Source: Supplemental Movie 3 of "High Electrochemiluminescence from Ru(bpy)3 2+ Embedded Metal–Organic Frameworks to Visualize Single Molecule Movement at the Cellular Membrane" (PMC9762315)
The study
The authors make porous metal-organic framework particles about 90 nm wide that hold the ruthenium dye Ru(bpy)3 2+ (RuMOFs), and test them as labels for the membrane protein PTK7 on living cells. The particles carry the Sgc8 aptamer, which binds PTK7. With the co-reactant tripropylamine and a sufficient electrode voltage, the dye emits electrochemiluminescence (ECL), light made by an electrochemical reaction without an external lamp or laser.

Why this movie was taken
It is part of the test of the label on CCRF-CEM cells, a suspension line chosen because it over-expresses PTK7. Both panels are ECL and show the same field: left, labelled "ECL image of CCRF-CEM cells"; right, labelled "Corresponding real-time ECL imaging of CCRF-CEM cells". How the left image was built is not stated. Colour appears to be false colour for light intensity, with no key. Frame interval, duration and voltage timing are not given for this movie. The white scale bar has no printed value; it is 3.5 µm in the related figure, so probably the same here.

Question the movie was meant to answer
Where does ECL light from the labelled cells appear, and how does it behave over time?

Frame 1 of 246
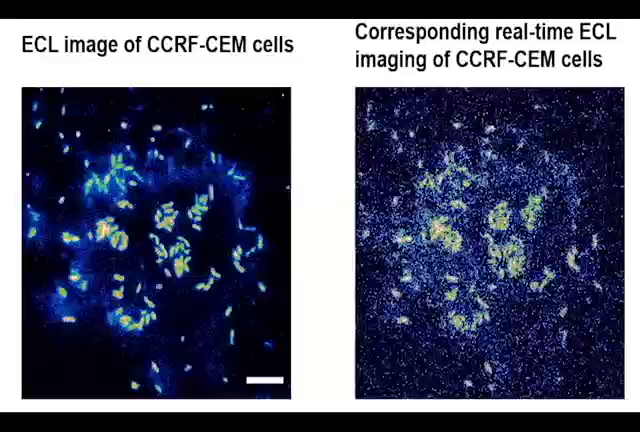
The system is a living leukemic T-cell line, CCRF-CEM, whose plasma membrane carries PTK7, a Wnt-linked receptor pseudokinase. Sgc8 aptamers bind PTK7's extracellular part and tether the RuMOFs to the cell surface. In related ECL systems, the electrode oxidises tripropylamine to short-lived radicals that react with Ru(bpy)3 2+ and leave it excited, so it emits light. When the dye is fixed to beads, only the part within about 3 µm of the electrode glows (PMC8162283), so the signal probably comes mainly from PTK7 on the membrane facing the electrode. The movie probes where that light arises and whether it is steady, flickering or fading.

The labels are already emitting in this first frame, so the onset is not shown. Emission is patchy: dense clusters and short arcs lie within a roughly round zone of weaker, grainy light. If the bar is 3.5 µm, that zone is about 17 to 18 µm across. A CCRF-CEM cell in suspension is about 14 µm wide (PMC13077101), so the zone would need a flattened cell, more than one cell, or label spread onto the electrode, and no membrane marker decides which. In the reference panel the clusters resolve into short rods, roughly 1 µm long and far larger than a 90 nm particle, so none can be read as a single receptor. The clusters could be PTK7-rich patches, aggregated particles, or membrane in closer contact with the electrode. Isolated rods outside the zone are probably RuMOFs stuck to the electrode, or on neighbouring cells.

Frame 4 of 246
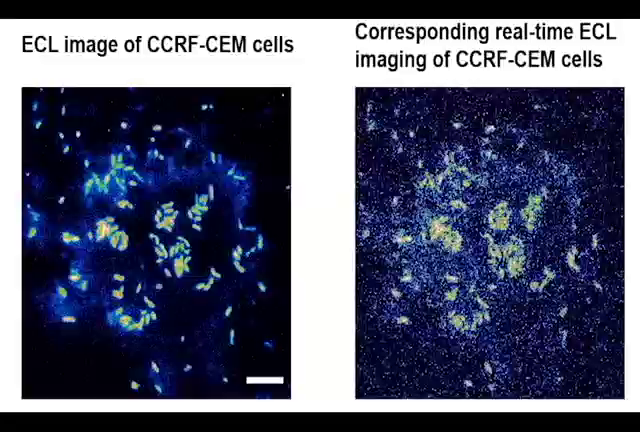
The labelled membrane shows no visible change over these three frames: the same RuMOF clusters, arcs and isolated spots emit in the same places at about the same brightness, and none appears, goes dark or moves. Even the fine grain in the real-time panel looks the same. Separate exposures of weak ECL should differ in that grain, so these frames may repeat one exposure.

The stillness therefore cannot yet show that the PTK7-bound particles are fixed in the membrane, or that the dye and tripropylamine are reacting at a steady rate. It also leaves open whether the clusters are PTK7-rich patches, particle aggregates or sites of closer contact with the electrode. Telling these apart would need at least a new exposure, in which lasting clusters could be compared with spots that flicker or fade.

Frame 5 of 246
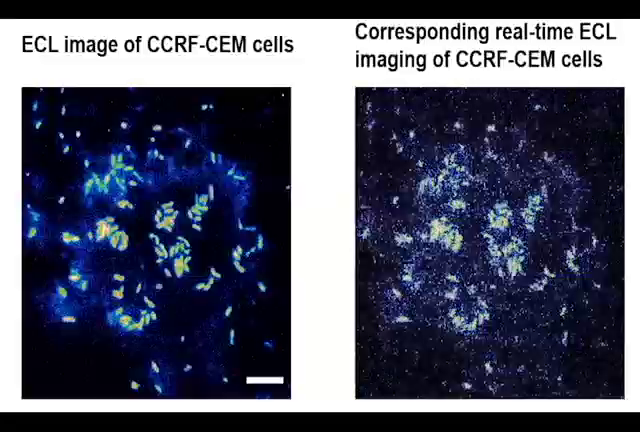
The RuMOF labels now emit less light overall, and the loss is uneven: the weak, grainy light over most of the presumed footprint and around it drops by roughly a quarter in display brightness, while the dense clusters and the arc at its edge dim by less than a tenth and stay in place. The patch of haze above the left cluster is an exception and barely dims, so that part of the membrane may carry more label. The fine grain has changed too, so this is probably the new exposure that was missing before. The left panel is almost unchanged and probably serves as a fixed reference.

Because the clusters persist, they are unlikely to be chance flashes; their particles stay put over this step, whether held by PTK7 or stuck to the electrode. The lost haze may have come from sparse membrane labels, dye leaked from the particles, or background ECL; the cell-free background falls just as sharply, which makes background a likely share. A general fall in emission, perhaps from tripropylamine depletion, electrode fouling or a voltage change, could push such weak light below visibility first. Video compression may exaggerate the loss, and one step does not establish a decay.

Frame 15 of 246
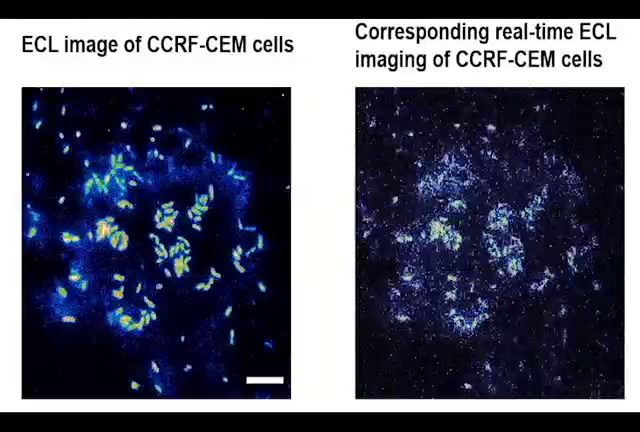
The RuMOF labels first hold their output and then lose more of it late in this interval. From frame 5 to about frame 11 the weak, grainy light across the presumed footprint stays near its reduced level, with no clear recovery; it then falls again with the dense clusters between frames 12 and 15. By the end the clusters and lower arc have lost roughly a fifth to a third of the display brightness they had in the first exposure. A stepwise fall shared by haze and clusters could follow changing radical supply at the electrode, for example as tripropylamine is drawn down or voltage changes, but video compression could sharpen the steps.

The central clusters lose somewhat more of their emission than the large cluster nearer the left edge. Slower tripropylamine resupply beneath the cell's middle might explain this, though a few exposures are weak evidence. All the main clusters and the lower arc keep their positions, so the dimming reflects reduced light output, with no visible sign of labels moving across the membrane or detaching.

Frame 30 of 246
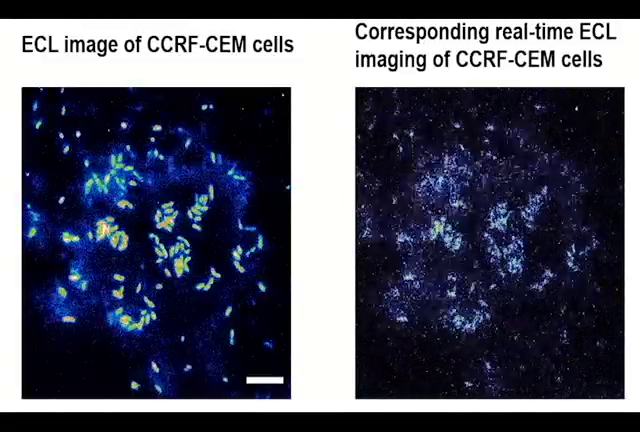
The RuMOF labels keep losing light output, now as a slow decline carried through several distinct exposures, which makes real fading more likely than compression alone. The left cluster's bright area shrinks to a small core and the central clusters lose their strongest emission, each falling by about 15% in display brightness. Isolated spots outside the footprint also end a little dimmer, though more erratically from exposure to exposure. The clusters and lower arc stay in place, so their particles show no sign of moving across the membrane or detaching in bulk.

If spots beyond the presumed cell are fading as well, a cause shared across the electrode, such as tripropylamine depletion or surface fouling, fits better than a cell response like PTK7 internalisation. Gradual loss of active dye from all the particles would look similar. My earlier idea of slower resupply beneath the cell's middle now looks unnecessary: the left cluster started brightest, so a roughly proportional fall would also leave its core standing out longest.

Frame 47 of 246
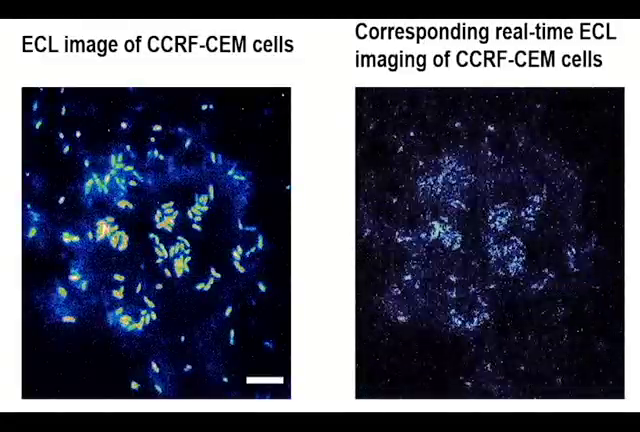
The RuMOF labels go on fading, but only modestly over this interval, and the clusters still mark the same places. The left cluster's core dims by about a tenth yet remains the brightest site, still clearly above the central clusters. The weaker labels at the right edge and in the short arc below the central clusters lose about a quarter of their display brightness and sink toward the grain. The left core briefly looks broader and paler partway through, but this is no larger than the exposure-to-exposure flicker.

The slow loss with fixed positions still fits a dwindling reaction, through less tripropylamine, a fouled electrode or less active dye, better than labels leaving the membrane. Within each cluster the bright grains rearrange between exposures while the outline holds. That could be individual particles emitting intermittently, but the sparse photons collected in each exposure would give similar speckle by chance. PTK7 internalisation has no visible support, though slow loss of some labels cannot be excluded.

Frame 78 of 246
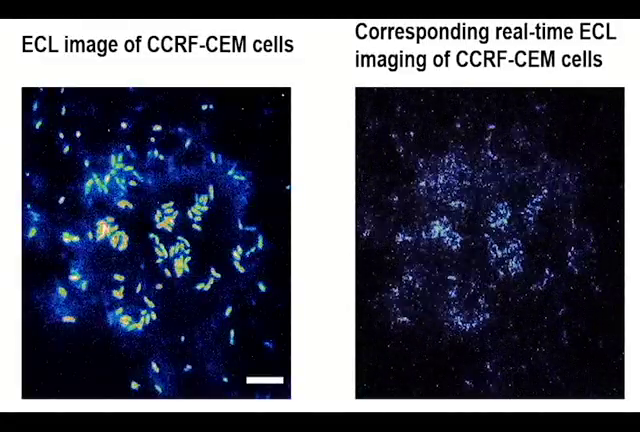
The RuMOF labels have entered a slower phase of fading: across 31 frames they lose about as much light as they lost in roughly half that time before. The left cluster flickers but stays the brightest, the central clusters hold nearly steady, and the lower arc and the labels near the left and right edges weaken by about a fifth.

A fast fall followed by a slow tail would fit tripropylamine being used up near the electrode until diffusion sets the pace. Gradual loss of active dye, with the porous particles still supplying many reactive Ru(bpy)3 2+ sites, could give a similar tail. The unkeyed intensity scale prevents a choice between them. The clusters keep their outlines and spacing, so the labelled sites show no drift or merging, but this stillness does not distinguish PTK7-bound particles from electrode-bound ones.

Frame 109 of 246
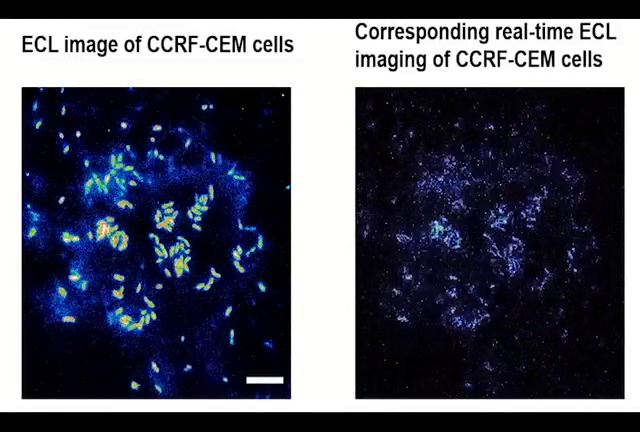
The RuMOF labels keep fading slowly, and over these 31 frames the loss is shared by every site and clearly exceeds the flicker between exposures. The left cluster, central clusters and lower arc each lose about 12 to 18% of their display brightness, and the grainy light over the upper part of the presumed footprint loses about a quarter. The left cluster keeps its bright core. Sustained emission means the electrode is still making tripropylamine radicals and the particles still hold reactive dye, which fits either a dwindling, increasingly diffusion-limited supply or a large, slowly declining store of Ru(bpy)3 2+ in the pores.

The left and central clusters decline by similar fractions within the noise, so a common cause across the electrode remains enough to explain them. The faster loss of the haze may mean that it includes background ECL, or that weak light sinks below detection first. The clusters and lower arc keep their positions, so PTK7 clustering, internalisation or bulk label loss still has no visible support.

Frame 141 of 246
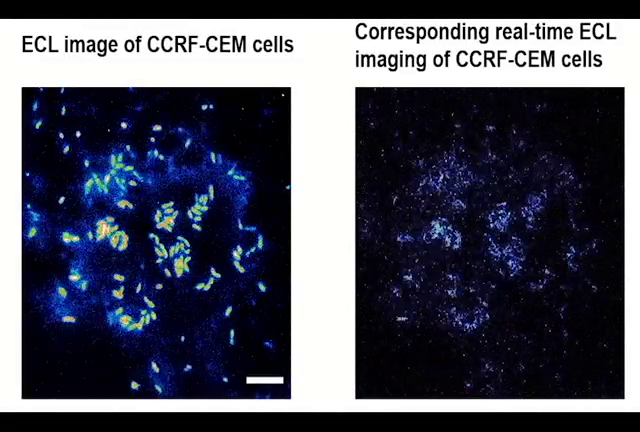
The RuMOF labels have reached a near-plateau: over these 32 frames any loss of light is close to the flicker between exposures. The left cluster keeps its bright core, perhaps slightly dimmer, and the main central clusters end about as bright as they began. The sparse grain around the lower footprint looks slightly thinner at the end, but one exposure cannot establish a loss.

Radical production and the remaining reactive dye thus seem nearly balanced over this stretch, with tripropylamine perhaps arriving about as fast as it is consumed.

The clusters and lower arc still hold their places. In other work, leukemic CEM cells take up nanoparticles coated with Sgc8 (PMC6928176), but without a frame interval this stillness may mean only that the recording is short, or that particle aggregates or electrode contact hold the labels in place.

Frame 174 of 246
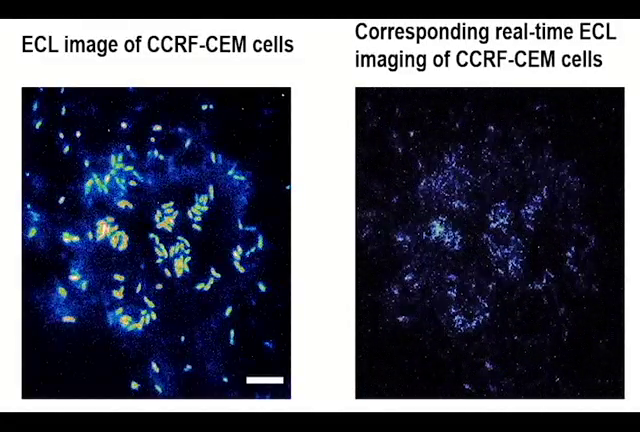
The RuMOF labels hold their near-plateau: over these 33 frames, total emission rises and falls between exposures with no clear net loss. The left cluster keeps its bright core, and the central clusters and lower arc end about as bright as they began, within the flicker. The grain around the lower footprint brightens partway through but ends near where it started.

In known ECL chemistry, tripropylamine is consumed but Ru(bpy)3 2+ returns to its starting state after emitting and can react again (PMC8162283). A steady output therefore suggests that co-reactant still arrives and that little dye is now being lost, and it argues against rapid ongoing electrode fouling, although a loss of several percent could hide in the flicker.

The dark gap between the central clusters and the right-edge labels stays dark, and the clusters do not spread. Freely diffusing PTK7 labels might blur these borders in time, so the particles are probably confined, by crosslinking several receptors, aggregating or touching the electrode.

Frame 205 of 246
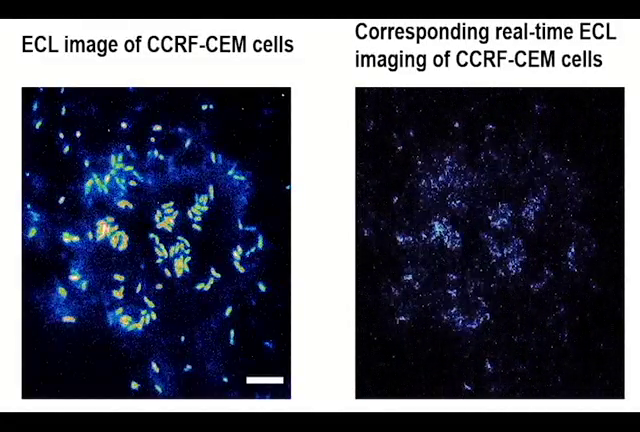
The RuMOF labels stay close to their plateau but end this interval about a tenth dimmer at most sites. Left cluster, central clusters, lower arc and the haze over the upper footprint brighten together at about frames 186 to 190, drop together at frame 191, and stay low to the end, while the right-edge label does not follow and ends a little brighter.

Much of this flicker is therefore shared between sites, and the cell-free background follows it in part. That fits a common influence such as radical supply at the electrode, voltage or image gain better than separate events on the membrane, and video compression could add to it. Finer changes, such as the right-edge label's, are unshared and probably reflect chance in the few photons collected. Because the flicker could hide a slow decline, my last note's inference that little dye is being lost should be held loosely.

Emission keeps returning at the same sites, so the particles remain in place and within reach of tripropylamine radicals, with no visible sign of PTK7 labels redistributing or leaving in bulk.

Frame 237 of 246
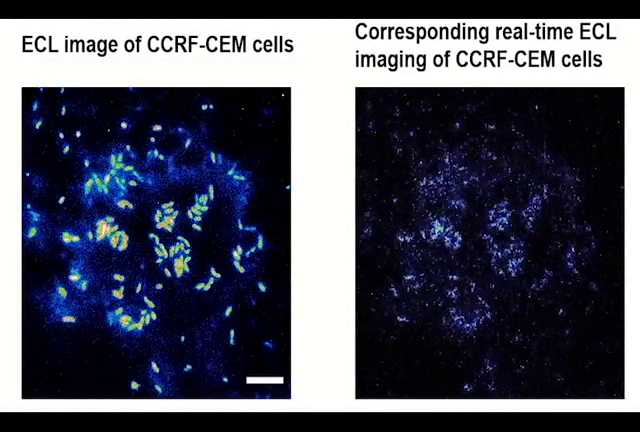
The RuMOF labels recover slightly, all together: the left cluster, central clusters and lower arc each gain about 10% in display brightness, which brings total emission back to about its level around frame 174. Part of the dip at the end of the last interval was therefore reversible, and cannot have been permanent loss of dye or particles. A gain shared by separate sites points to something common, such as radical supply at the electrode or image gain, rather than a change in PTK7 at any one patch.

The fast early fall has given way to a long, low but persistent output. This fits a reaction that first draws down tripropylamine near the electrode and then runs on what diffusion brings, with Ru(bpy)3 2+ being reused. Early loss of the most exposed or weakly held dye remains possible.

Individual grains change while each cluster keeps its outline, and the grain in one exposure does not predict the next, as expected from chance photon arrival. The movie thus supports stable labelled sites, but without a membrane marker or a PTK7-negative control it cannot show how many are receptor-bound.

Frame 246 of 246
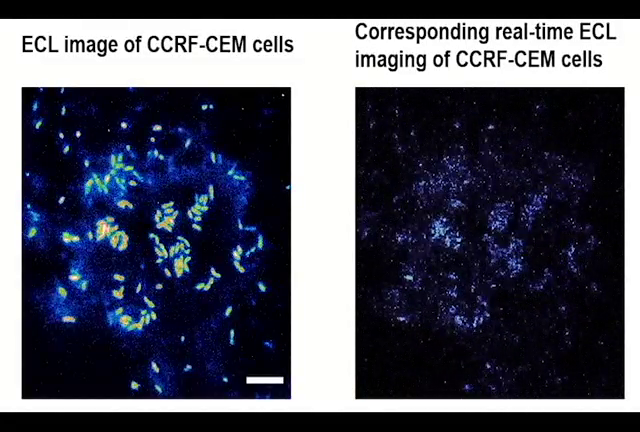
The RuMOF labels end the movie still emitting on their low plateau, with no net loss or gain beyond flicker. The grain repeats across several frames, so this interval probably holds only about three separate exposures. The left cluster keeps the brightest core. A small labelled site between it and the lower arc brightens in the last exposure while the left and central clusters stay level or dim slightly, but this rise is within that site's usual scatter and needs no separate cause.

Light thus comes from the same patches throughout: output falls early, then persists. Tripropylamine depletion giving way to diffusion-limited supply, with Ru(bpy)3 2+ reused, is a plausible cause, but early loss of accessible dye or partial electrode fouling would also fit. If the bar is 3.5 µm, the labelled sites have stayed fixed to within about 0.1 µm since the early exposures, so the pattern shows no PTK7 redistribution, and no labelled site visibly vanishes as uptake might cause. It cannot separate receptor-bound particles from aggregates or electrode-bound ones. A PTK7-negative cell, a membrane marker and known voltage timing would be needed to decide.

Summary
CCRF-CEM cells display PTK7 on their plasma membrane, and Sgc8 aptamers are meant to tether RuMOFs to it. In known ECL chemistry, the electrode oxidises tripropylamine to short-lived radicals, which react with Ru(bpy)3 2+ so that it emits and can react again. On dye-coated beads only the part within about 3 µm of the electrode emits (PMC8162283), so light should come mainly from labels near the electrode.

The labels already emit in frame 1, as clusters, arcs and haze within a zone about 17 to 18 µm across if the bar is 3.5 µm, wider than a 14 µm suspended CCRF-CEM cell (PMC13077101). Display brightness at the main clusters falls by about a quarter by frame 15, continues down through frame 47, and declines more slowly to about frame 109. From frame 109 to 246 most sites lose only about another tenth, with a dip near frame 205 that recovers by 237. Overall the main clusters lose a little over half of their display brightness. Site positions hold throughout. Tripropylamine depletion followed by diffusion-limited supply could explain this, as could loss of accessible dye or electrode fouling. No clock is shown, so only frame numbers can be given.

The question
The movie answers the question partly. It shows clearly that light arises from fixed sites: the left cluster, central clusters, lower arc, right-edge labels and isolated spots outside all recur to frame 246, fixed to within about 0.1 µm, with dark gaps between them. Averaging the real-time exposures turns the grainy clusters into the same short rods as the left panel, which is therefore probably an accumulation of exposures like these. Early fading gives way to weak, persistent, flickering emission. Spots inside and outside the presumed footprint fade by similar amounts, so the fading needs no cell response.

It does not show how much of this light comes from PTK7-bound particles, because there is no membrane marker, PTK7-negative cell or aptamer control here. The cause and rate of fading also remain open without voltage timing, a frame interval or an intensity key. In the same paper's companion recordings, light appears when the voltage steps to about +1.35 V and nearly disappears at -1 V, and isolated emitters dim gradually over 60 minutes, so slow fading does not require a cell.

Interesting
1. Labelled sites are clustered, with a dark zone between the central clusters and the right-edge labels. PTK7 may be patchy, or the membrane may touch the electrode unevenly. Confidence is high in the pattern, low in the cause. Pairing ECL with fluorescent Sgc8 and a contact-sensitive method, such as interference reflection, would separate these.

2. The emitters are short rods, about 1 µm by 0.4 µm if the bar is 3.5 µm, far larger than a 90 nm particle. Averages of early and of late exposures give the same rods, so they are not merely a product of how the left image was processed. Similar rods lie outside the presumed footprint, which argues against labelled microvilli as the only explanation. Chains or larger crystals of RuMOF, or other label-coated rods such as stray bacteria, are alternatives. Confidence is high in the shape, low in identity. Electron microscopy of the same field and imaging of bare and label-free electrodes would test this.

3. Sites flicker partly in step, as does the cell-free background, while the fine grain within them is independent from one exposure to the next. A shared influence, such as radical supply, voltage or image gain, plus chance photon arrival would explain both, with no need for blinking particles. None of the sites drifts or visibly disappears into the cell, perhaps because crosslinked receptors or electrode contact pin the labels. Confidence is moderate to high for fixed positions, low for mechanism. Recorded electrode current, raw photon counts and timed uptake assays would help.

